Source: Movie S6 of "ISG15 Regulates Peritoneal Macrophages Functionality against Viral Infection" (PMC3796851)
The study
The authors compare cells from normal mice and from mice lacking ISG15, a small ubiquitin-like protein induced by interferon. They infect fibroblasts and peritoneal macrophages with viruses and also test how macrophages handle particles and infected cells.

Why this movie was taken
It is one of a set of bead-uptake films comparing ISG15+/+ and ISG15−/− macrophages, with or without interferon. This one shows ISG15−/− mouse peritoneal macrophages treated with type I interferon alpha (100 units/ml, 16 h) and then given 1 µm latex beads labelled with GFP, about 10 beads per cell. No virus is added. Single panel: grey is the transmitted-light (phase contrast) image of the cells, green is the bead fluorescence. Live imaging on a confocal system. The printed clock runs from 0 to about 1 h 32 min over 112 frames, so about 50 s apart if evenly spaced (the caption says 2 hours; the methods say every 10 min). Scale bar 75 µm.

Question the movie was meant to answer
Do interferon-treated macrophages without ISG15 take up the beads, and if so how many cells do so and when?

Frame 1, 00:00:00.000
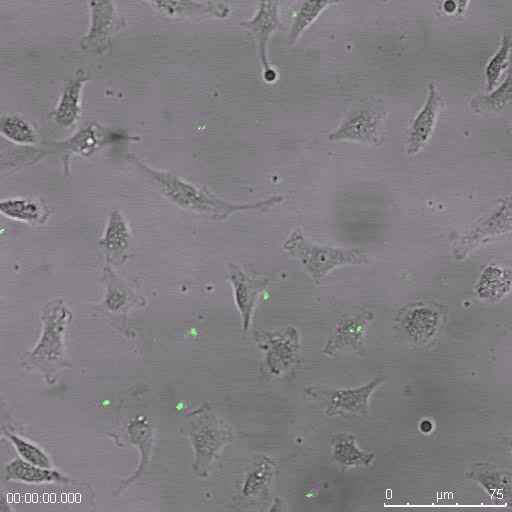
These are peritoneal macrophages, phagocytes that crawl over the dish and sample what they touch. When surface receptors bind a particle (for uncoated latex, scavenger receptors in other macrophages [PMC2527561]), actin pushes the membrane around it, and the closed cup pinches off as a phagosome that is carried inward and matures by fusing with lysosomes. Interferon alpha, sensed through IFNAR and JAK-STAT signalling, switches on hundreds of genes. Normally one of these is ISG15, which is attached to other proteins and also acts unattached. These cells received the interferon signal but cannot make ISG15, so the film asks whether they can still take up beads, how many do so and how soon.

At the start the macrophages are attached and mostly well spread. Many are elongated, with trailing processes or ruffled edges and granular, vesicle-rich cytoplasm, while a few are rounded. Firm uptake of a fluorescent bead cannot be called: most bead signal lies in small clumps on bare substrate, one touches a cell's margin, and only one cell has beads over its body, either engulfed already or bound on top. A few cells, however, already carry dark, compact particles of bead-like size, as does the bare glass. These could be dark granules, debris, or beads lying outside the thin fluorescence section, so uptake may have begun unseen.

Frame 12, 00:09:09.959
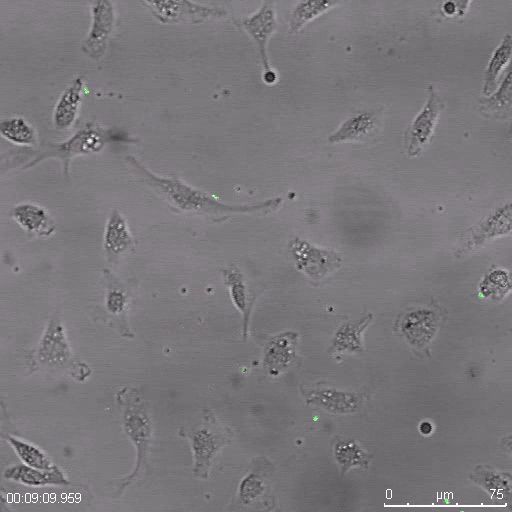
These macrophages are actively sampling their surroundings, and one is already collecting particles. Most fluorescent beads are still carried by the fluid: they change place every minute or so, and several brush past cells without being held. The cell with beads over its body at the start lost that signal within a minute, so those beads were probably loosely bound or passing above it. Three cells now have bead signal at their margins, but these contacts are new.

The clearest capture is by a ruffling cell that already carried a few dark particles. Between about five and eight minutes another dark particle drifts to its edge, is gathered there and is then carried over its body. Its particles look unlabelled, but some drifting particles show a dark centre with a rim of bead signal, so they may well be beads lying just outside the thin fluorescence section. If so, bead signal alone will undercount uptake.

The cells' own machinery is working. Lamellae and ruffles extend and retract within minutes, as expected of actin turnover, and some cells become more compact with more bright vesicles, perhaps macropinosomes, although focus could contribute.

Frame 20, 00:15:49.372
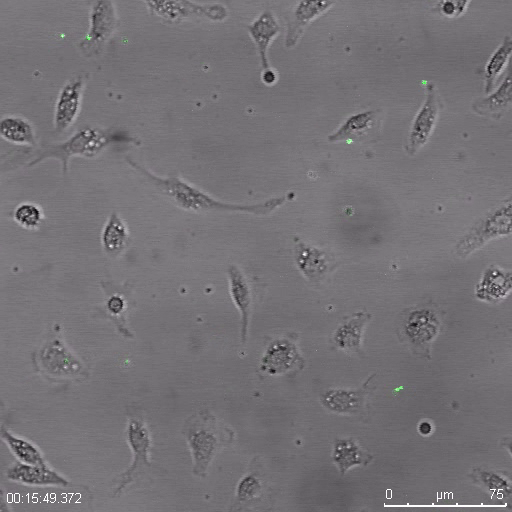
One living macrophage is probably taking up labelled beads. The ruffling cell that had gathered dark particles meets more at about 9-12 minutes. One of these shows bead signal as it reaches the margin, and from about 12 minutes a faintly fluorescent dark spot stays within the cell's outline beside its other dark particles. This supports reading the dark particles as beads lying mostly outside the thin fluorescence section, though a bead bound to the surface would look the same.

Elsewhere, the signals at all three margins seen at nine minutes are lost. For cells where no particle remains, that fits weak adhesion. Beads now touch three other cells. On two of these, an elongated cell's tip and another's side, signal has been present for about a minute but shifts by several microns. One spread cell has faint signal over its body in this frame alone, which could equally be a bead above it.

That spread cell shows the clearest membrane activity: its large ruffle churns, then folds back into a smooth lamella, leaving bright vesicles at its base, probably macropinosomes. Nearby, one macrophage rounds up within minutes and another contracts its body, leaving thin lamellae behind. Actomyosin contraction with loss of adhesion is likely; early death is possible.

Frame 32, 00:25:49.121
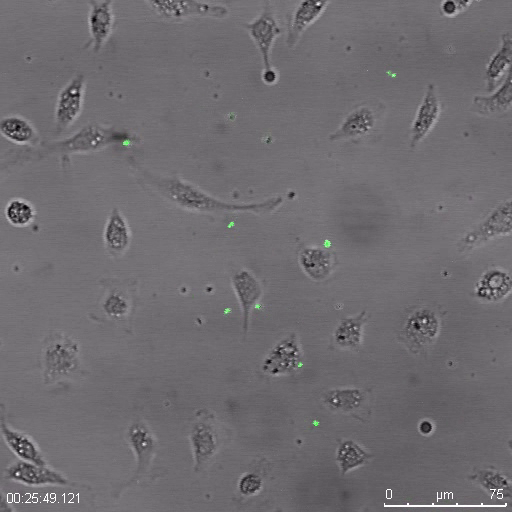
Uptake continues in a few macrophages, but it shows mainly as dark particles rather than bead signal. The once-ruffled cell now carries roughly six or more and keeps them as it reshapes. A spread cell near the field's edge has carried two for many minutes. The cell with a small round body at the end of its process has just met one at its margin. The earlier part-fluorescent arrivals suggest these are beads settled below the fluorescence section.

Other contacts fail. The bead on the elongated cell's tip and the one along its neighbour's side shifted and were gone by about 21 minutes, and the faint signal over the spread cell vanished too. Four cells now have fluorescent beads at a margin or process, all too new to call uptake.

The cytoskeleton remains active: one spindle-shaped cell broadens into a fan over several minutes, probably by actin-driven protrusion, then partly narrows. The macrophage that had contracted within thin lamellae has flattened again, which argues against death there. Its rounded neighbour stays round, so its fate is open. Bright vesicles fade in several cells at once, perhaps only from a focus shift.

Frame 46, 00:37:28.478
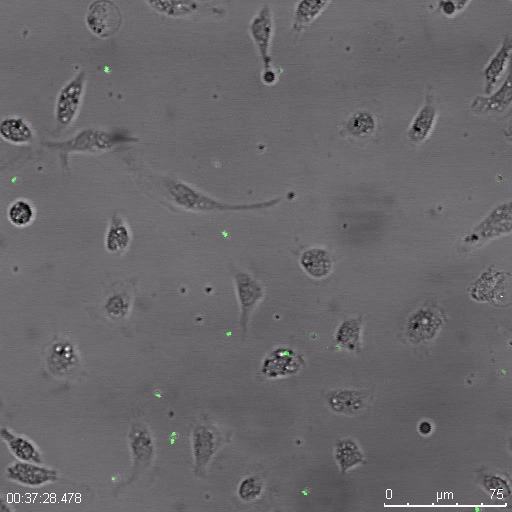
Living macrophages now capture and keep beads. At about 27 minutes a fluorescent bead lies over a flat, vesicle-rich cell; 50 seconds later a dark particle sits on its body instead and stays there. At 34 minutes another spread cell has a bead at its margin, and by 36 minutes a dark particle occupies that spot and remains. The loss of signal is therefore probably a bead sinking below the fluorescence section, not release. The cell with the round body on its process draws its margin particle inward over about six minutes. Internalization itself is not proven. Other bead signals do leave with no particle behind.

Two macrophages appear to be dying. Between about 27 and 30 minutes, a spread, elongated cell balloons into a smooth, pale sphere with its granules off to one side, while a rounded, vacuolated cell abruptly loses its bright edge, leaving a flat granular patch with a pale blister. Neither recovers by 37 minutes. Membrane failure and osmotic swelling probably explain this, suggesting lytic death, but no permeability dye confirms it. The first held two dark particles beforehand, and one becomes faintly fluorescent as it swells, as expected of a bead lifted toward the section. Whether beads contributed is unknown.

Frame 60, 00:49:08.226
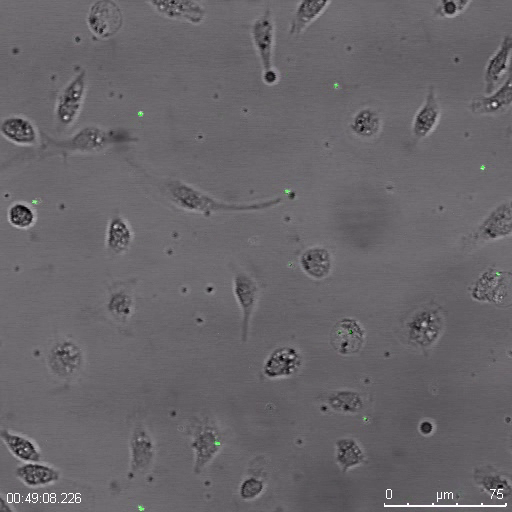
Another living macrophage captures a bead. A fluorescent bead touches a small cell's margin at 44 minutes, lies over its body at 45 and at its opposite edge at 46, then appears as a dark particle there that the cell still holds at 49 minutes. The flat cell and the cell with a round body on its process also keep their particles, the latter now with three. Adhesion and retention therefore work in several cells, although attachment and engulfment cannot be told apart here.

A third macrophage appears to be dying. It contracts from an angular, spread shape into a compact body by about 43 minutes, already carrying dark particles. By 45 minutes it is loosening, and by 47 minutes it has ballooned into a pale sphere with displaced granules, probably through membrane failure and swelling. Two particles beside its granules gain bead signal as it swells, suggesting earlier capture, while a bead arriving at its edge turns dark in place. Contraction preceded that arrival, but not the cell's first particles, so a role for beads is open. The two earlier casualties remain unrecovered.

Some contacts on intact cells are still lost. New ones, including one at the long cell's tip, are too recent to call uptake.

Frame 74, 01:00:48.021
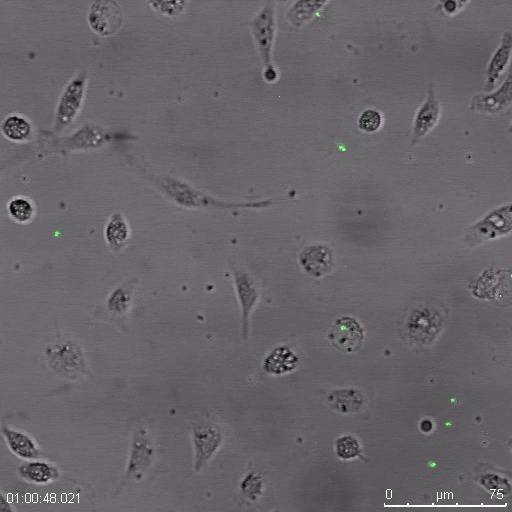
Intact macrophages keep gathering particles. One spread cell with a dark particle at its edge receives a second at about 54 minutes, and by 59 minutes the two lie together over its body. Its neighbour gains one at its side at about 53 minutes, soon after bead signal appears at that spot. The flat cell has several by 1 h, and the small cell still holds its single one. These particles move with the cells, as expected of tightly bound or engulfed beads; their dark look probably means they lie outside the fluorescence section. Several fluorescent contacts, including that at the long cell's tip, are lost.

The swollen third casualty keeps one faintly fluorescent spot in nearly the same place beside its granules, while others come and go. The fixed spot fits a bead captured before collapse; the changing ones may be beads moving through focus or sticking afterwards. Nothing here is active phagocytosis by the dead cell. All three casualties remain unrecovered.

Several cells reshape: an angular cell rounds early on, leaving a thin process, probably by actomyosin contraction and detachment, and two others become compact and bright-edged later. One of these already carried dark particles, with faint signal at 1 h. Rounding preceded the third collapse, but cells here have also re-spread, so their fate is open.

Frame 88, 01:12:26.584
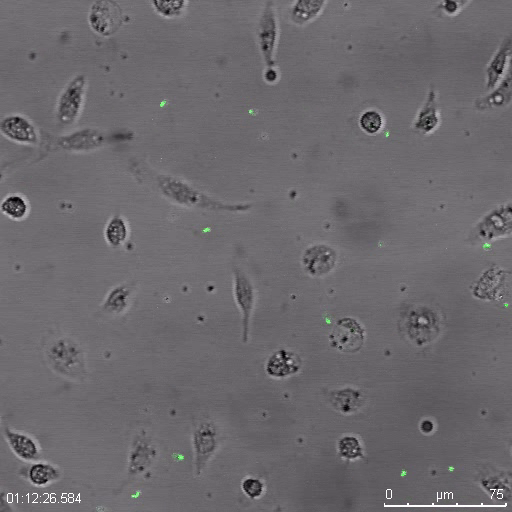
Loaded macrophages hold on to their particles. The flat cell now has a dark cluster that shows faint bead signal at about 1 h 9 min, supporting the view that such particles are beads mostly outside the fluorescence section. Two neighbouring spread cells and the small cell also keep theirs as they reshape, and the most heavily loaded cell rounds around a dense cluster. Many more fluorescent beads pass through at 1 h 11 min, and most brush by without being held, so many encounters do not end in capture. A bead now touching a spread, vacuolated cell's margin is too recent to call uptake; that cell already holds two dark particles.

The third casualty keeps faint signal at one spot beside its granules until about 1 h 11 min, and a dark particle remains there, which favours a bead captured before collapse. The bead at its edge appears to be a new contact.

The cytoskeleton stays active: one rounded macrophage elongates, showing that rounding can be reversible, while another rounds up, a spindle cell contracts and the long cell retracts its tip by roughly 10 µm late on. A cell above the third casualty looks smoother, with its dark particles to one side, possibly early swelling, but this is too recent to call death.

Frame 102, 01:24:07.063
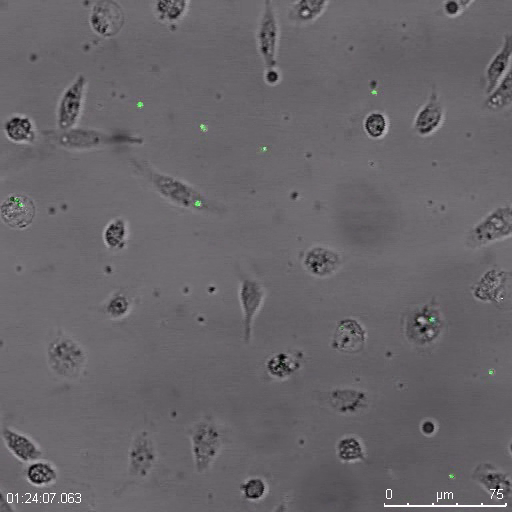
A fourth macrophage has probably died, and it reveals beads that its dense body had hidden. The compact, rounded cell below the elongated group turns into a larger, pale sphere between 1 h 12 min and 1 h 14 min, as expected of membrane failure and osmotic swelling. Dark particles with faint bead signal are visible within it as it starts to pale, with no bead arriving from outside. They brighten within about two minutes and then keep nearly the same row for ten minutes. Earlier uptake, with swelling lifting the beads into the fluorescence section, is the best reading; surface-bound beads remain possible. The timing cannot show that beads caused death.

The third casualty's spots fade and return at nearly the same places, which fits changing focus better than fresh sticking. Among intact cells, one spread macrophage goes from two dark particles to five by 1 h 24 min, and its neighbour and the flat cell keep theirs. Other fluorescent contacts are lost; beads now over the long cell and a vesicle-rich spread cell are too recent to call uptake.

The long cell retracts its process by roughly 15 µm, probably through actomyosin contraction and weakened adhesion. The cell suspected of swelling has not ballooned, so early death there is less likely.

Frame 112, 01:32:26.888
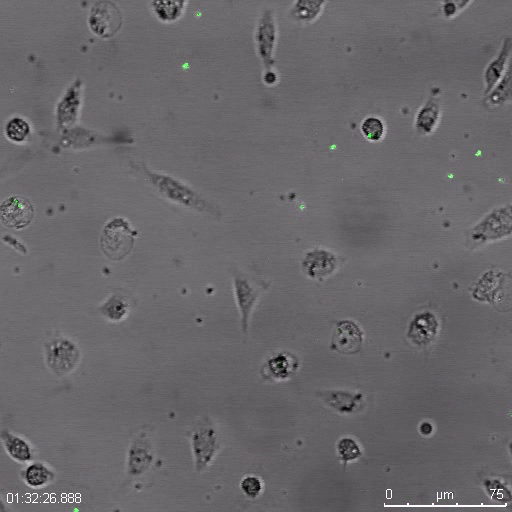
A fifth macrophage has probably died. The compact, rounded cell between the long cell and the fourth casualty pales at about 1 h 27 min and balloons within a minute, pushing its granules to one edge, as expected of membrane failure and osmotic swelling. A dark particle had sat at its edge since about 1 h 12 min and stays on the rim after collapse, so this one was probably only attached. The fourth casualty keeps its beads in the same row, now for almost 20 minutes, which supports uptake before death.

Living cells also retain beads. The most heavily loaded macrophage shows faint bead signal within its dark cluster while extending pale lobes, so that cluster probably contains engulfed beads. Two spread neighbours hold about four or five dark particles each, the flat cell a similar cluster and the small cell one. The bright bead reaching a rounded cell at the end joins dark particles already there. Other contacts fail: beads over the long cell and the vesicle-rich spread cell are gone within two minutes.

So this film shows probable uptake by living cells without ISG15. One focal plane cannot separate every engulfed bead from a bound one, and any effect of missing ISG15 needs the matched controls.

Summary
Macrophages take up particles by binding them, pushing an actin-driven membrane cup around them and closing it into a phagosome. Here interferon-treated cells lacking ISG15 probably complete this, though the fluorescence alone hides it. Beads bright in the fluid often appear as dark particles once a cell holds them, probably because they then lie outside the thin fluorescence section. Three living cells show this change, at about 27-28, 34-36 and 44-47 minutes, and each keeps its particle to the end. The most loaded cell gathers particles from about five minutes, and one spread cell goes from two at 1 h 11 min to five by 1 h 24 min. Many other contacts are lost within minutes.

Ruffles churned and folded back by 16 minutes, and cells spread, contracted and re-spread. Five cells probably died: two at 27-30 minutes, then one each at about 47 minutes, 1 h 12-14 min and 1 h 27-28 min. Three of these held bead-like particles that gained fluorescence as they swelled.

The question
Yes, probably: at least ten of roughly 30 intact cells carry discrete dark, bead-sized particles at the end. A few carried such particles at the start, so not all need be beads captured during the film. The first filmed gathering is at about 5-8 minutes, and fluorescence-to-dark capture is clear from about 27 minutes. The fourth casualty, whose beads appear as it pales at about 1 h 13 min and stay to 1 h 32 min, is the best evidence of earlier uptake. Without z-stacks or outside-bead quenching, bound and engulfed beads cannot always be separated.

In the companion film of interferon-treated normal cells, many more lit beads stay put late on (about 53 sites against 3 here). That film also has far more visible beads, about 108 against 14 per frame, and its captured beads stay fluorescent. Bead supply and focus therefore differ, and this pair alone cannot show how much ISG15 matters. The untreated ISG15−/− film also shows cells with dark particles. The literature is mixed: ISG15−/− mouse macrophages are reported to have reduced phagocytic capacity [PMC5659798], but human stem-cell-derived ones phagocytose normally [PMC9288839].

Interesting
First, several macrophages round up and then balloon, displacing their granules. This suggests lytic death, perhaps pyroptosis, necroptosis or light damage. The untreated ISG15−/− film shows similar swollen cells, so added interferon is not required. Human ISG15-deficient macrophages are prone to apoptosis and pyroptosis [PMC9288839]. Bead load alone is an unlikely cause, because the most loaded cell survives. I am fairly confident of death, not of its type. Permeability dye, caspase-1/gasdermin D or RIPK3/MLKL inhibition, reduced illumination and bead-free cells would test this.

Second, a small round body, about 7 µm, stays at the end of one macrophage's process from 0 to 92 minutes, although that cell takes up three or more bead-like particles; another remains with a cell at the field's edge. They could be peritoneal lymphocytes or dead cells tethered but not engulfed. The association is clear; identity is a guess. CD19, CD3 and annexin V staining would help.

Third, capture is uneven: some cells collect five or more particles while the long cell and the spindle cell keep none that I can identify. This may reflect receptor level, local bead supply or cell state. My confidence is moderate. Compare IgG-coated and plain beads, with a membrane dye, z-stacks and outside-bead quenching.

